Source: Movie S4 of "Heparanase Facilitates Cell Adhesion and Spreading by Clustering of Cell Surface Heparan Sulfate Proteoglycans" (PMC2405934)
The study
Heparanase is an enzyme that cuts heparan sulfate, a sugar chain carried by cell surface proteoglycans. The authors use KKDC, a peptide copied from a heparin binding domain of heparanase, to test whether binding to cell surface heparan sulfate affects how cultured cells behave, apart from enzymatic activity.

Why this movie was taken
It is one of four time-lapse conditions (control scrambled peptide, heparanase, KKDC, KKDC with heparin). Here, rat C6 glioma cells were plated in a 6-well plate in complete medium, kept 20 h in serum-free medium, then incubated with KKDC plus heparin (10 µg/ml in the caption), a soluble competitor for heparan sulfate binding. Single panel, greyscale transmitted light on an inverted microscope; no fluorescent marker. The caption states one image every 10 min for 10 h; the file has only 22 frames, so the real interval or span in it is unsure. No clock or scale bar; scale not given.

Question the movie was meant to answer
How do the shape and attachment of the cells behave over time when KKDC is given together with heparin?

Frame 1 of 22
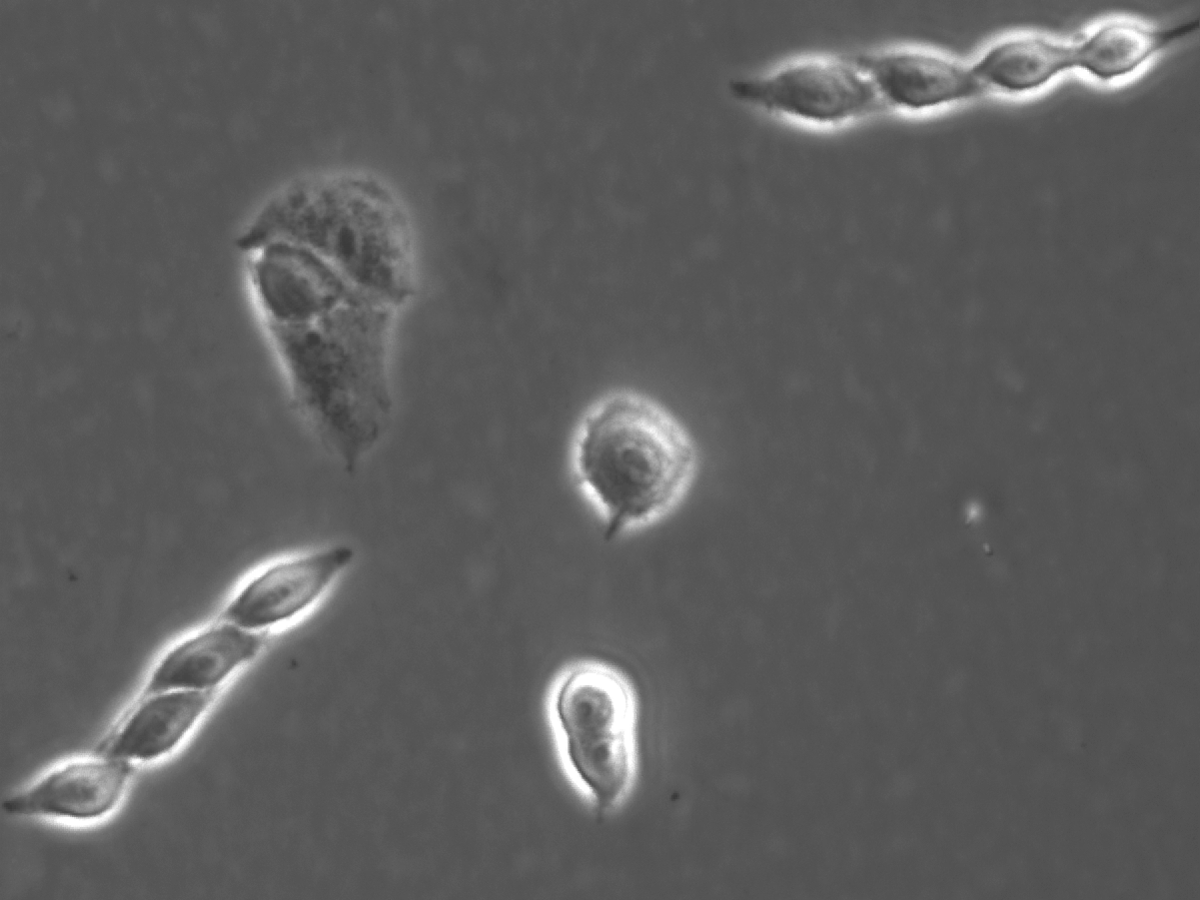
These C6 glioma cells hold the plastic through integrins bound to adsorbed matrix, helped by heparan sulfate proteoglycans such as syndecans. In other adherent cells, clustering syndecan-4 activates PKC-alpha and then Rac1, which drives lamellipodia that flatten the cell [PMC8268284]. KKDC carries a heparin binding sequence but no enzyme, so it could act this way simply by binding the sugar chains. Soluble heparin should occupy the peptide first. If surface heparan sulfate is the target, these cells should keep the shape and grip they have now. One caution limits every such reading: the same frames are also deposited as the scrambled-peptide control, so which treatment these cells received is uncertain.

At the start, most cells are weakly spread, as expected after 20 h without serum. Two files of four spindle cells, probably sister cells that stayed attached after division, have thick bodies with strong phase halos and taper to narrow tips at the ends. A compact pair, its two nuclei visible, is thicker still, and a lone rounded cell has a thin skirt and one short process. One cluster is already different: its cells lie flat, with broad, granular, low-halo cytoplasm around a plumper cell. Spreading therefore varies at baseline, and each cell must be judged against its own starting shape.

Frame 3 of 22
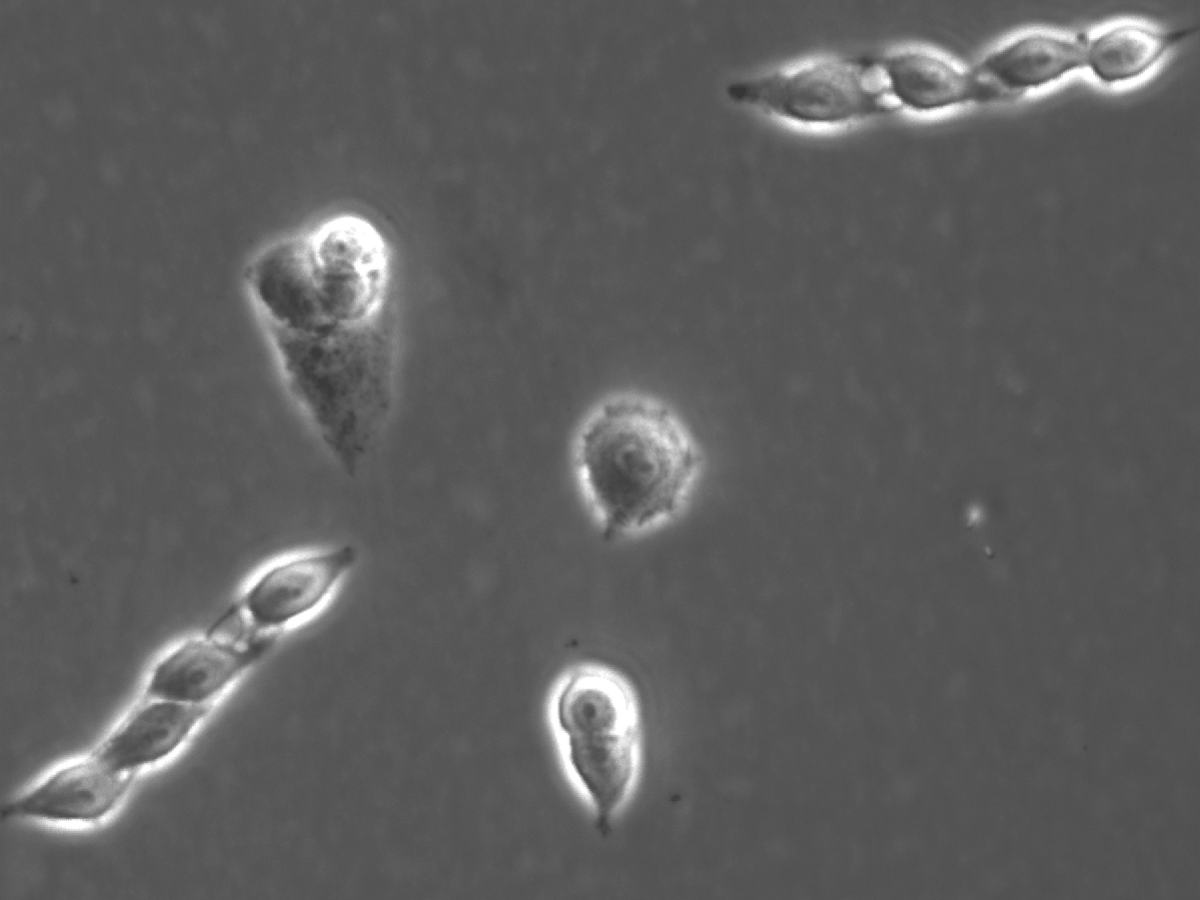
The widest cell of the flat cluster gives up its spread shape. Within one frame interval its broad, granular sheet draws in to a thick, high-halo body against the plumper cell, and by now a bright round lobe sits above a second, dimmer one. Such a rapid retraction needs adhesions to release while cortical actomyosin contracts. Mitotic rounding is one candidate, and the two lobes could be daughters, but no chromosomes or furrow are clear; the cell may simply have lost its grip and slid onto its neighbours. The flat cell below keeps its hold, so release is local and cannot be pinned on heparin.

Elsewhere the cells remodel without net spreading. The end cell of one file pulls back from its neighbour, leaving thin membrane bridges, and small rounded protrusions, probably blebs, swell at a junction in the other. The lone cell shortens its process and ruffles its rim, so its actin is active, yet it barely widens. Such restlessness is ordinary for weakly attached cells and does not yet say whether any peptide is acting on them.

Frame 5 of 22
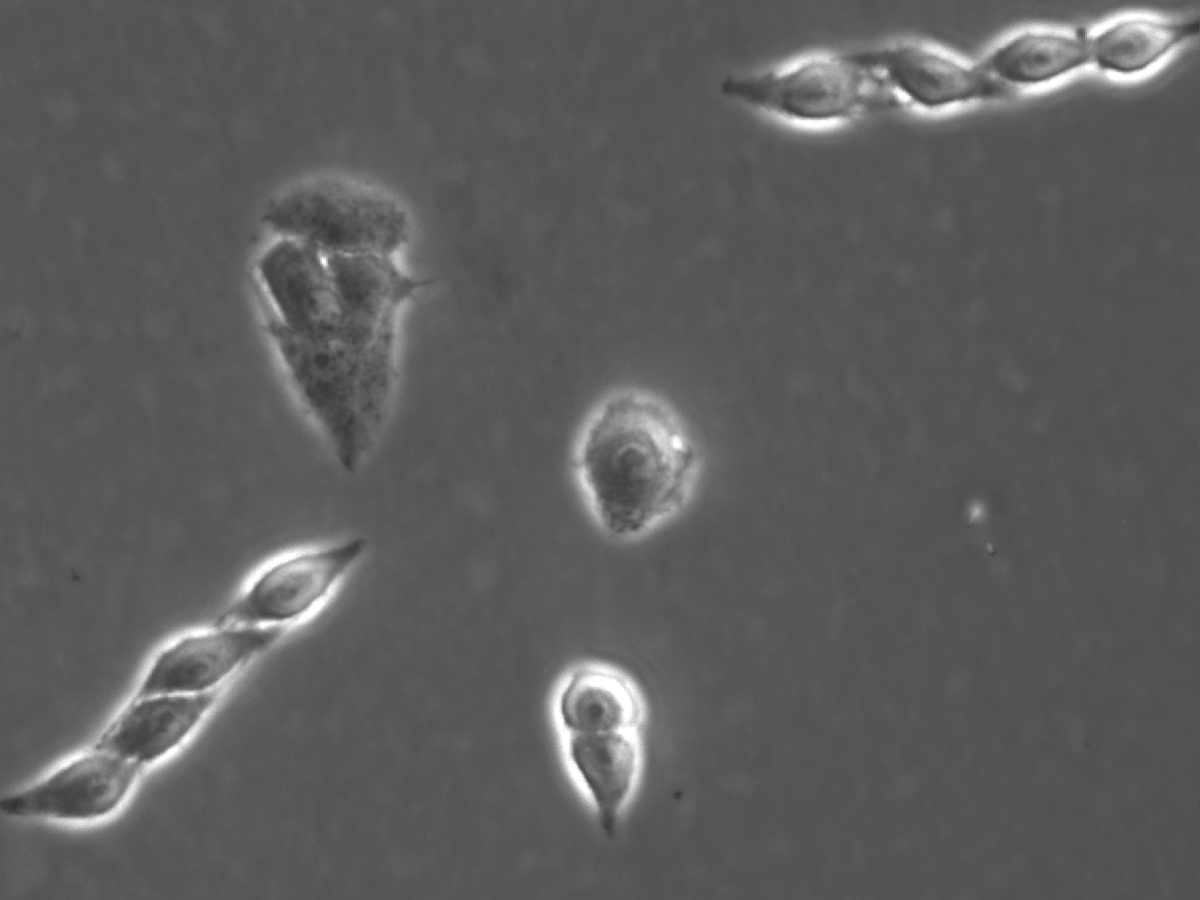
The widest cell of the flat cluster had probably rounded up to divide: its two bright lobes have become two separate, flattening cells. Over two frame intervals both lose nearly all their halo and a clear boundary runs between them. The outer daughter fans into a broad, granular cap over the cluster, while the inner one settles against its neighbours and sends out a thin lateral spike. Chromosomes were never resolved, so mitosis is inferred, but simple loss of grip would not readily yield two cells. After division, adherent cells typically rebuild integrin adhesions and push out actin-driven lamellipodia. The spreading machinery therefore works here, and this return to a flat shape need not involve KKDC.

Some thick cells also loosen their shape. In the file nearest the cluster, the end cell farthest from it flattens: much of its inner halo goes and its granular cytoplasm darkens and broadens. The separated end cell at the other end closes its gap. The lone cell loses its lower process and about a third of its bright halo while its rim keeps ruffling, so it is thinning with little gain in area. The blebs at the far file's junction shrink. These changes are small and could be ordinary fluctuation.

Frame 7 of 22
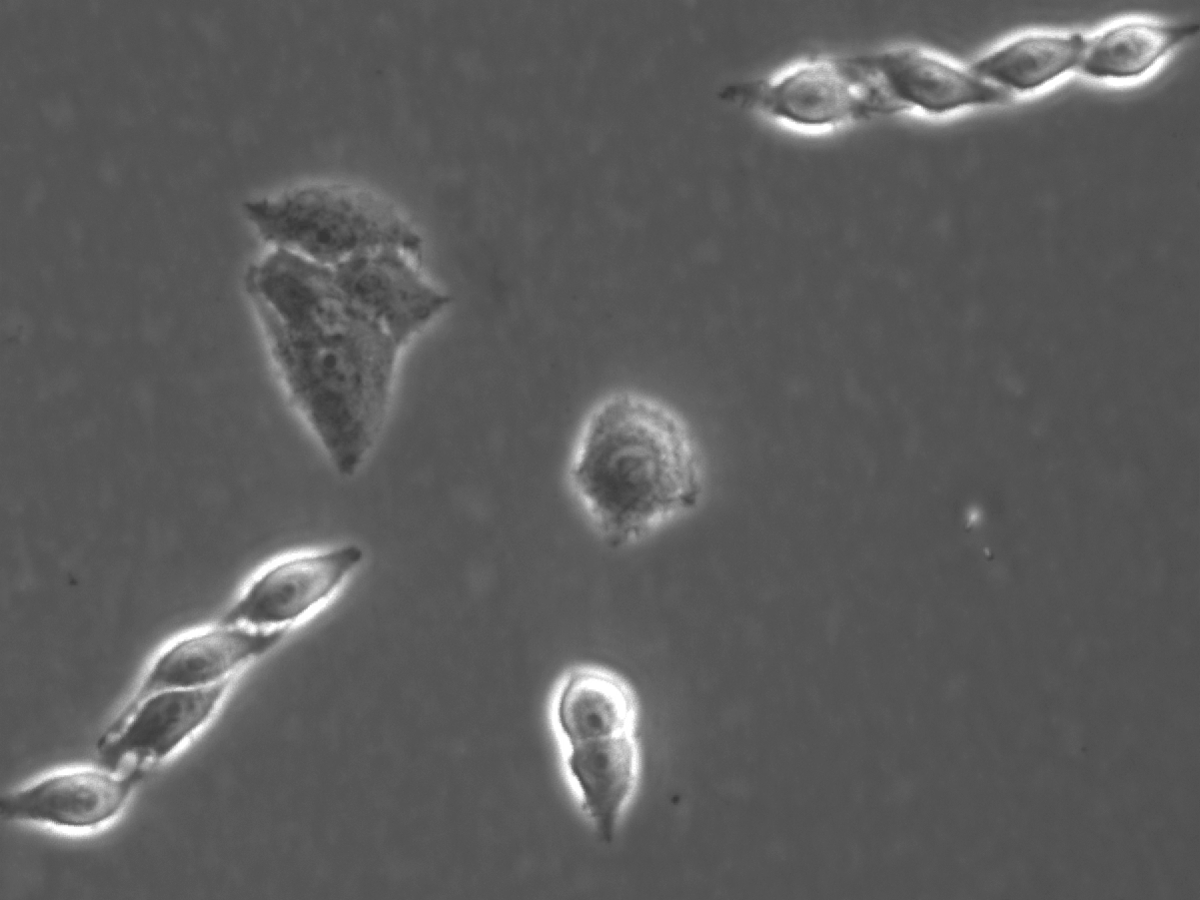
The two presumed daughters in the flat cluster are now polarising as they spread, which supports division followed by re-adhesion. The inner one turns its thin spike into a broad triangular protrusion: the spike probably found a foothold, and branched actin then filled in a lamella behind it. The outer daughter draws its rounded cap into pointed corners, as if contractile edges were pulling between anchored sites. The plumper cell beside them loses the strong halo along its free side, so it is flattening too.

The file nearest this cluster does the opposite. Its end cell farthest from the cluster, which had just flattened, thickens again, regains its halo and draws away from its neighbour, leaving a narrow connection with small rounded bright protrusions, probably blebs or retraction remnants. Contractility appears to be outpacing adhesion there, and the brief spreading did not hold. The other file and the compact pair change little in area. The lone cell keeps losing halo, a sign that it is slowly thinning onto the plastic although its outline hardly grows. Vigorous spreading is thus confined to the flat cluster.

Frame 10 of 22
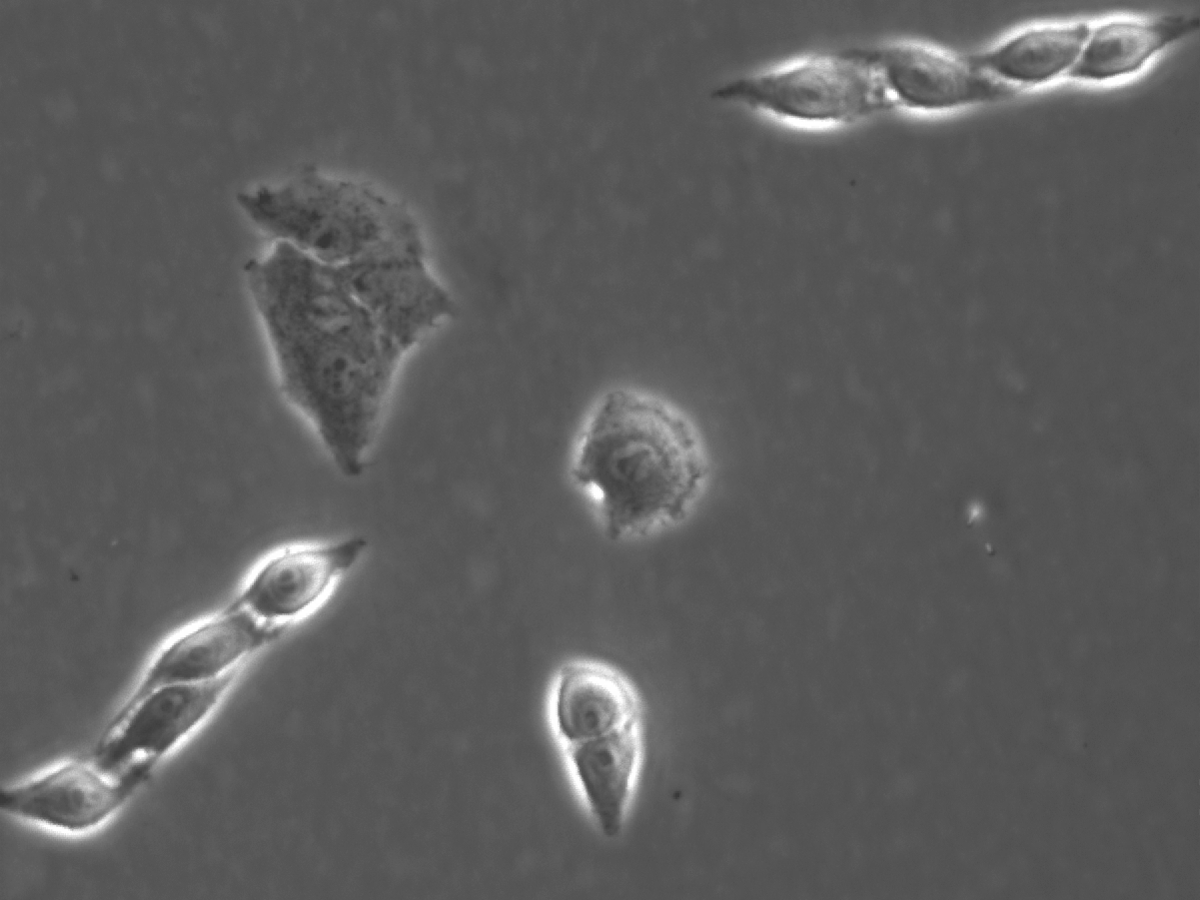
The presumed daughters in the flat cluster keep spreading and are now settling into a thin sheet with their neighbours. The outer one loses most of its remaining halo and pushes its free edge outward with fine projections. Its border with the inner daughter fades as both thin, while a bright cleft still separates it from the plumper cell. The inner daughter's pointed tip reaches out, then draws back slightly and blunts, so protrusion is being tested against adhesion rather than steadily advancing.

Thicker cells mostly rearrange. In the file nearest the cluster, the separated end cell regains a broader contact as its neighbour extends toward it, so the contraction I noted was temporary. In the other file, the free end cell lengthens its tail, and the two cells at the opposite end turn a narrow neck between them into a broad, straight seam, exchanging tapered tips for a wide cell-cell contact. The compact pair draws into a teardrop with a clear seam between its two cells, but stays thick. The lone cell is flattening slowly: its bright halo is now about a third of what it was at the start and its footprint about an eighth larger. It keeps a ragged, active rim; a bright spot at a new notch is probably a local fold or bleb.

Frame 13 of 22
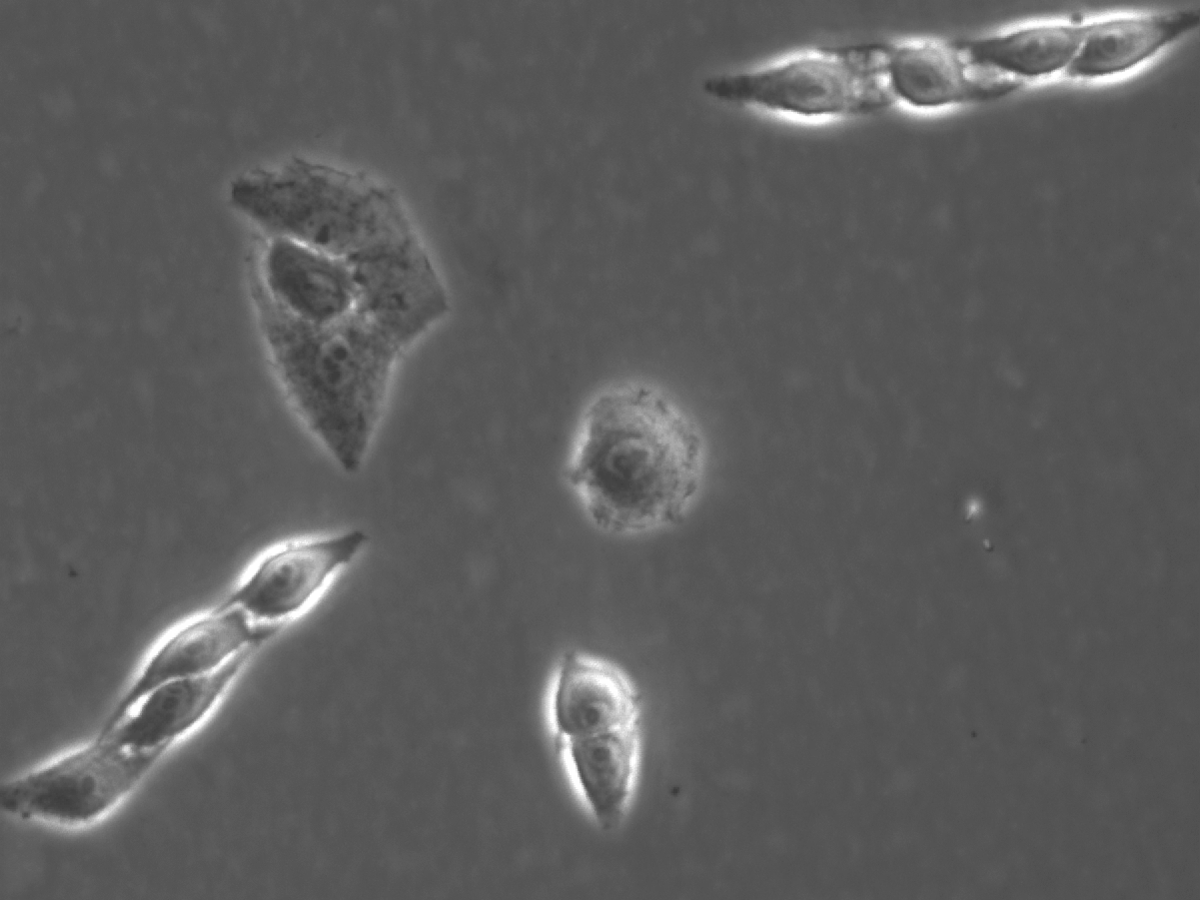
Spreading appears again outside the flat cluster. In the file nearest it, the end cell that had flattened, contracted and then regained contact flattens once more, abruptly, within one frame interval. Its junction first ruffles; then its inner halo disappears and its granular cytoplasm broadens against its neighbour, further than before. The restored contact may have offered a foothold or eased tension. Since this cell has already spread and recoiled once, ordinary fluctuation between grip and contraction explains it as well as any peptide does. The rest of that file stays thick.

In the cluster, the plumper cell does the reverse, drawing into a sharply outlined oval beside a thin sheet. Contraction or early mitotic rounding could do this; no chromosomes are visible. The presumed daughters keep spreading, and their outer margin fills in and straightens.

The lone cell quickly closes its notch, as a transient fold would, and loses a little more halo without clearly widening further. A middle cell of the other file compacts, and bright blebs or retraction remnants multiply at its junctions. Gains and losses of spreading thus coexist.

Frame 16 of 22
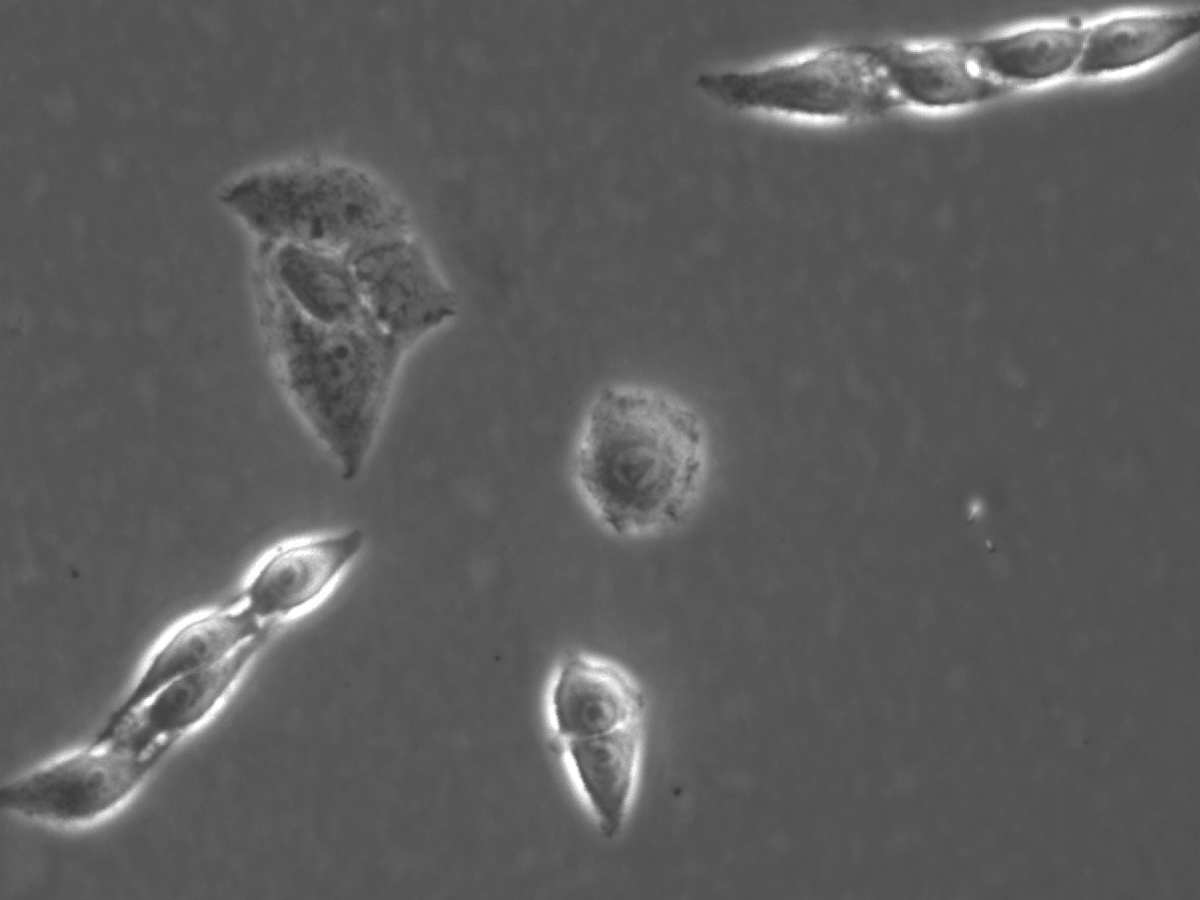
The C6 cells mostly redistribute the area they already hold. In the flat cluster, the border between the presumed daughters, which had faded, reappears as a continuous seam. Their margins probably meet and draw up slightly there, rather than merging into one sheet. The inner daughter stays spread and sharpens its anchored corner. The plumper cell elongates and loses some of its bright outline instead of rounding up, so the mitotic rounding I considered now looks unlikely.

In the far file, the compacted middle cell lengthens again and the free end cell thins and extends toward its tip, a modest real gain in spreading. In the nearer file, the end cell facing the cluster draws away from its neighbour, leaving narrow bridges, while the opposite end cell stays flat, so this time its spreading holds. The two middle cells between them shift from end to end toward side by side, their shared border turning to run more nearly along the file.

The lone cell folds its rim and sends out a short process, then loses both without widening. Its actin is active, but these protrusions are not converted into lasting adhesion; the frames do not show why.

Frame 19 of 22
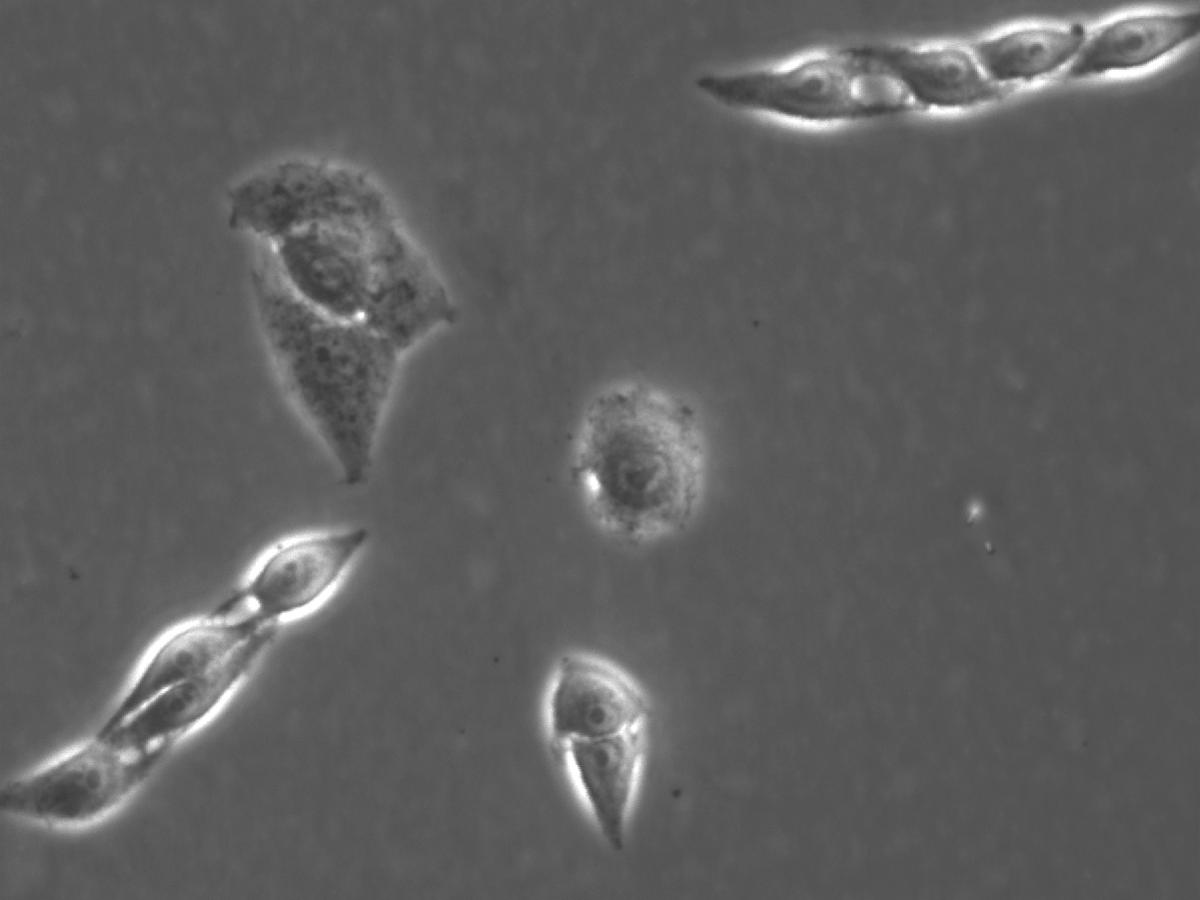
The C6 cells keep remodelling their contacts, with little lasting gain in grip. In the flat cluster, the seam between the presumed daughters breaks up and fades again, so it was a passing ruffle or overlap rather than a settled border. The outer daughter ruffles, then its pointed corner blunts and draws in slightly, probably as an anchored site slips. The plumper cell's border with the daughters blurs, while its opposite edge brightens against the lower flat cell, suggesting that it is thickening or pulling away there.

In the far file, the free end cell regains an inner halo around its nucleus, so its body thickens again, but its tail stays extended: that part of its gain in spreading is kept. The small bright bodies at its junction give way to one rounded, clear space, either a gap between cells or a large bleb. In the nearer file, a slit opens between the middle cells, and the gap behind the end cell facing the cluster widens. The compact pair's tip lengthens only slightly, and the lone cell's bright marginal folds shift without widening it. No general spreading develops, but whether a competitor or simply the absence of a stimulus explains this cannot be read from the cells.

